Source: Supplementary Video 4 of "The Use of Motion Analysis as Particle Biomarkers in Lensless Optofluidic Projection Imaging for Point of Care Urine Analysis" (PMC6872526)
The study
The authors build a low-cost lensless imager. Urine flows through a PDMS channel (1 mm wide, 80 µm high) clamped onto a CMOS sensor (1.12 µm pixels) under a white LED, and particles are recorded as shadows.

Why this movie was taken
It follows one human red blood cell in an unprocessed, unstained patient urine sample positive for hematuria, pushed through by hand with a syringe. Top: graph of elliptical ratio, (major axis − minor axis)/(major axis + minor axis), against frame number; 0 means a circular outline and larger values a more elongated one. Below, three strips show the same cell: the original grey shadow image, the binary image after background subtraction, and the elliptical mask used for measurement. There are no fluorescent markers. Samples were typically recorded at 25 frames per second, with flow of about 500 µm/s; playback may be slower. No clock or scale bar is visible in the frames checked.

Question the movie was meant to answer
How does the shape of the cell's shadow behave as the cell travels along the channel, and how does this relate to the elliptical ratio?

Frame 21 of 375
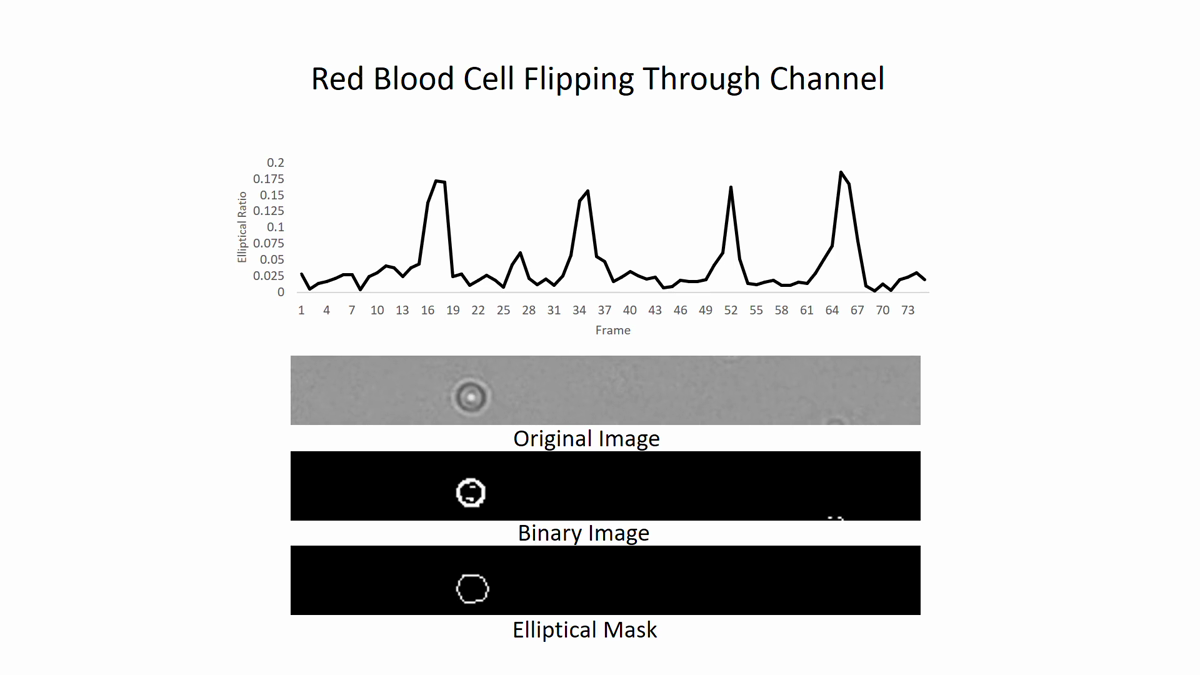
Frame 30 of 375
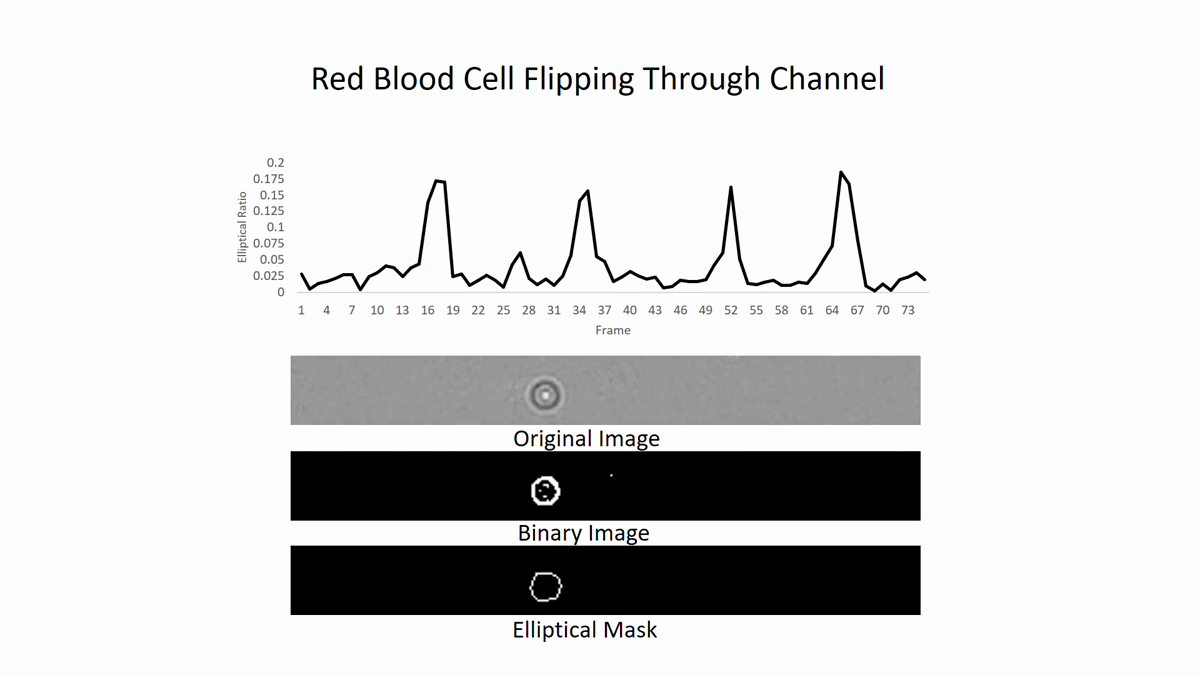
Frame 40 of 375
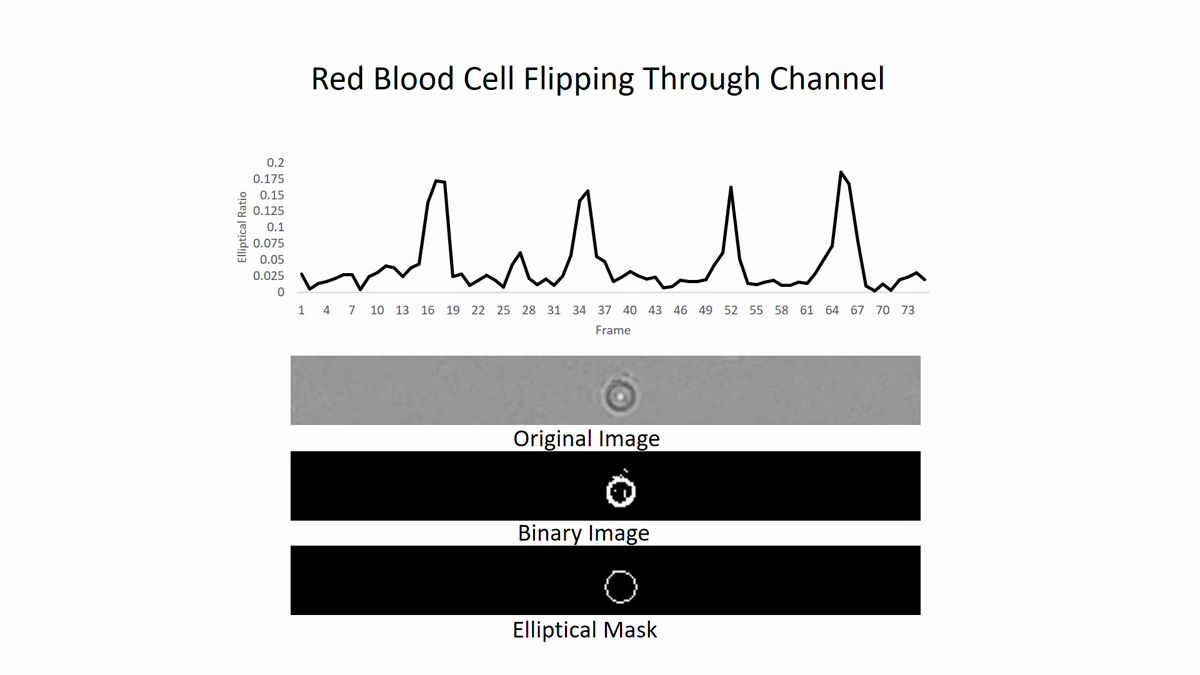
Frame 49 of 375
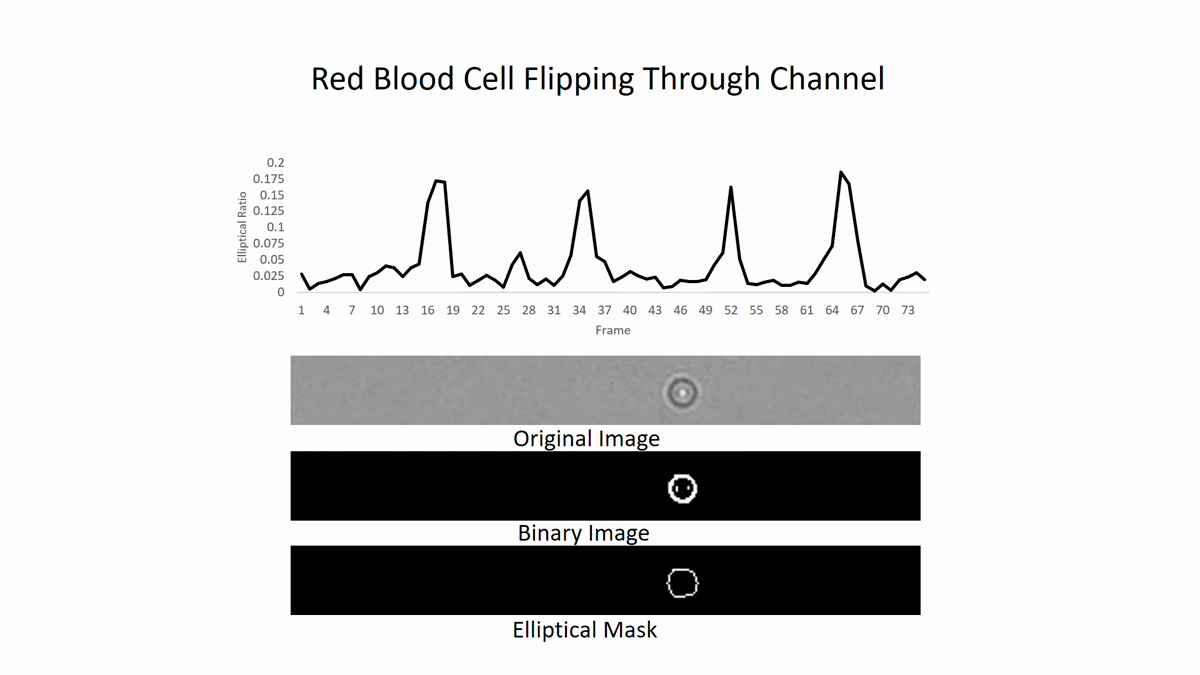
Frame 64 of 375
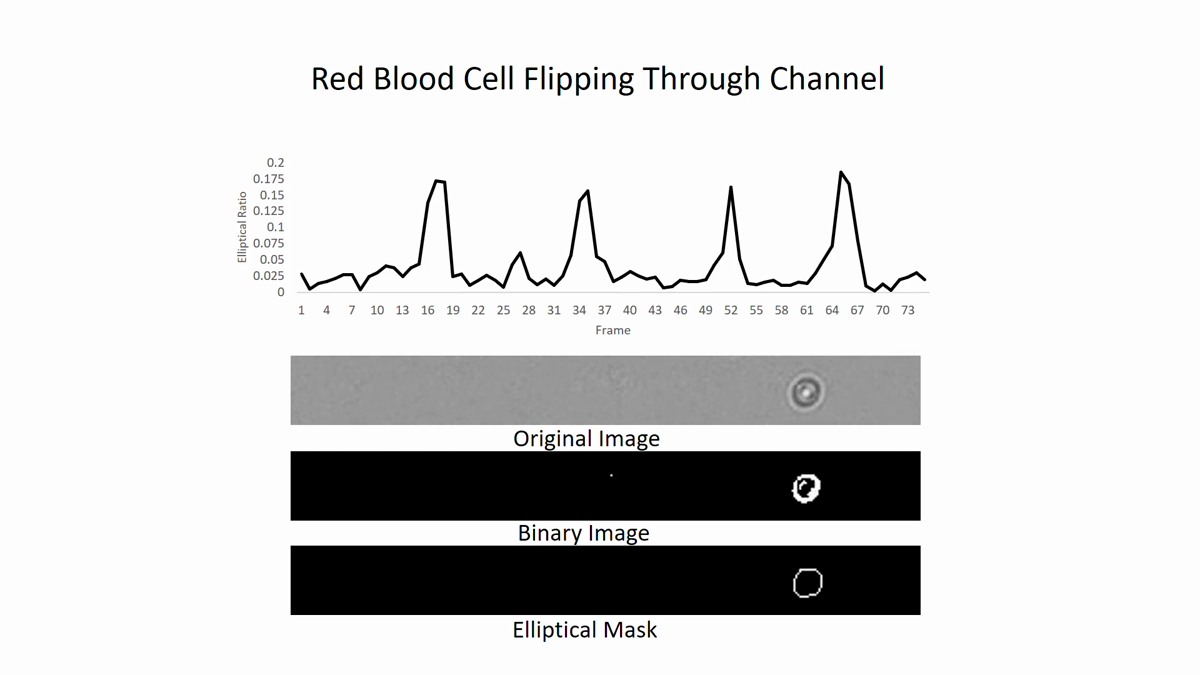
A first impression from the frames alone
Edge-on ovals lean to alternate sides of the flow, as half-turns about a wobbling axis would give. Seen: the oval leans one way at flips 1 and 3 and the opposite way at flips 2 and 4 (about 36, 45, 70 and 48 degrees from the flow). Established: a rigid disc on an intermediate Jeffery orbit, viewed along the velocity gradient, should show mirror-image leans on successive half-turns. Pure tumbling would put every oval straight across the flow. Inference: the cell follows a wobbling (kayaking) orbit. For a 4:1 disc, a 45-degree lean implies a sideways tilt of about 14 degrees when the cell is nominally face-on, with opposite sign in successive pauses. That tilt would change the ratio by only about 0.015, so the published metric could not see it. Lean angle is not part of the elliptical ratio and could serve as an extra motion marker.

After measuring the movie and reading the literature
Tumbling red cells lean alternately left and right
At each of its four flips this red blood cell's edge-on shadow leans to the opposite side from the flip before, and most trackable particles in a companion movie do the same, which fits the already described wobbling tumble (flip-flopping) of red cells.

A red cell in shear flow lies flat most of the time and turns over quickly. If its axis stays in the shear plane, each edge-on glimpse from above lies straight across the flow. If the axis points out of that plane, the cell wobbles and successive glimpses lean to opposite sides.

The stricter parts of the first reader's interpretation are not supported. A fixed Jeffery orbit needs equal leans; departures from crosswise are about 59, 44, 24 and 41 degrees. The predicted alternating sideways tilt in the face-on pauses was not detected. Whether the cell completes half-turns or rocks back through one face could not be decided, and the negative correlations that half-turns predict did not appear.

The observation holds. The movie is five loops of one 75-frame recording, all recovered. The one cell leans about -31, +46, -66 and +49 degrees at its four flips, alternating in 3 of 3 pairs. That pattern arises by chance one time in eight.

Video 1 supplies the replication. By structure tensor, 37 of 45 successive pairs over 12 particles are opposite; 6 of 12 alternate throughout and 10 of 12 mostly. Opposite pairs outnumber same ones at every threshold tried, weakly at the strictest. Bright-wing moments, lying at right angles to the structure tensor, give 34 of 45, but dark-contrast moments give only 27 of 45. So alternation there is supported by most, not all, estimators, and the absolute axis is ambiguous. The particles look like red cells, but the caption does not name the sample. Successive flips match better mirrored than plain, 0.91 against 0.64, over hand-listed clean flips. Video 3 did not replicate (62 opposite, 46 same, equal to shuffled data; 6 of 9 under strict isolation), in a field too crowded to trust tracking.

Wobbling tumbling with a varying amplitude is therefore the best explanation, inferred rather than seen. It is not new: PMC8767062, read in part, describes red cells viewed from the same direction rocking between plus and minus an orbital angle measured on edge, in more viscous fluid.

The source paper plots elliptical ratio; I found no lean angle in the passages, supplement or figure files examined. Its inset labelled frames 50-54 appears by eye to show the first flip.

What remains is small: the signed lean is readable in a lensless shadow. Its value for telling cell types apart is untested.

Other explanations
1. Random-sign leans: 1/8 in the main movie, not excluded there; disfavoured by Video 1 structure tensor and wings, though dark-contrast moments alone (27/18) would not reject it. About 0.05.
2. Pure tumbling in the shear plane: needs crosswise ovals; the main-movie leans are 31-66 deg from the flow by three estimators. About 0.02.
3. Fixed in-plane tilt from oblique light or sideways shear: needs same-sided leans; against by alternation. About 0.03.
4. Mask, loop or compression artefact: grey and binary strips agree and duplicates were removed. About 0.01.
5. Rocking out and back through the same face: not excluded by pixels. Main movie before/after antisymmetric correlations run -0.24 to 0.58, positive in 8 of 12 pairs, which nominally favours rocking; but face-on neighbours share 0.56-0.88, so a persistent asymmetry contaminates the test. Video 1 after subtracting each track's mean: 0.27 at +/-1 frame falling to about 0, where half-turns predict negative values. About 0.05, judged low because a freely turning disc at low shear should complete its turn (inference).
6. Diffraction exchanging long and short axis: a real concern for absolute angles in Video 1; would not by itself create alternation.

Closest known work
PMC8767062 (opened at passages): red cells in linear shear, viewed along the gradient at 25 fps, 'rocking to and fro between an orbital angle +/-phi observed when the cell is on its edge', with precession of the axis; orbits with phi below 30 deg were usually unstable. Same: viewpoint, quantity, alternation of sign. Different: medium 20-40 times more viscous than water, selected cells, lensed microscope; here urine in a lensless shadow. It cites Dupire et al. 2012 for the regime (not opened).
Seen in search only: PMC5259727 (red-cell orientation by in-line holography in viscoelastic flow), PMC10452265 (holographic urine analysis), PMC6200821 (acoustic orientation of red cells).
Left as new: only that the signed lean can be read from raw lensless shadows; no such use surfaced in checks.

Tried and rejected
- Alternating face-on tilt from ring ellipticity, bright-spot offset and dipoles: not found.
- Half-turn versus rocking from the antisymmetric image: inconclusive; the expected negative correlation for half-turns did not appear.
- Consecutive-pause asymmetry in Video 1: negative in 7 of 7 for cell 1, mixed in cells 3, 6 and 8.
- Dark-contrast moments as an independent check in Video 1: only 27/18.
- Strictest peak thresholds: 8/5, 9/5 and 7/3, too few to decide.
- Video 3: loose tracking 62 opposite, 46 same, equal to shuffle (62.1 +/- 3.1); strict isolation 6 of 9. No replication, but no proof of absence as tracking in the crowd is unreliable.
- No non-flipping control was measured: no white-cell movie is supplied.

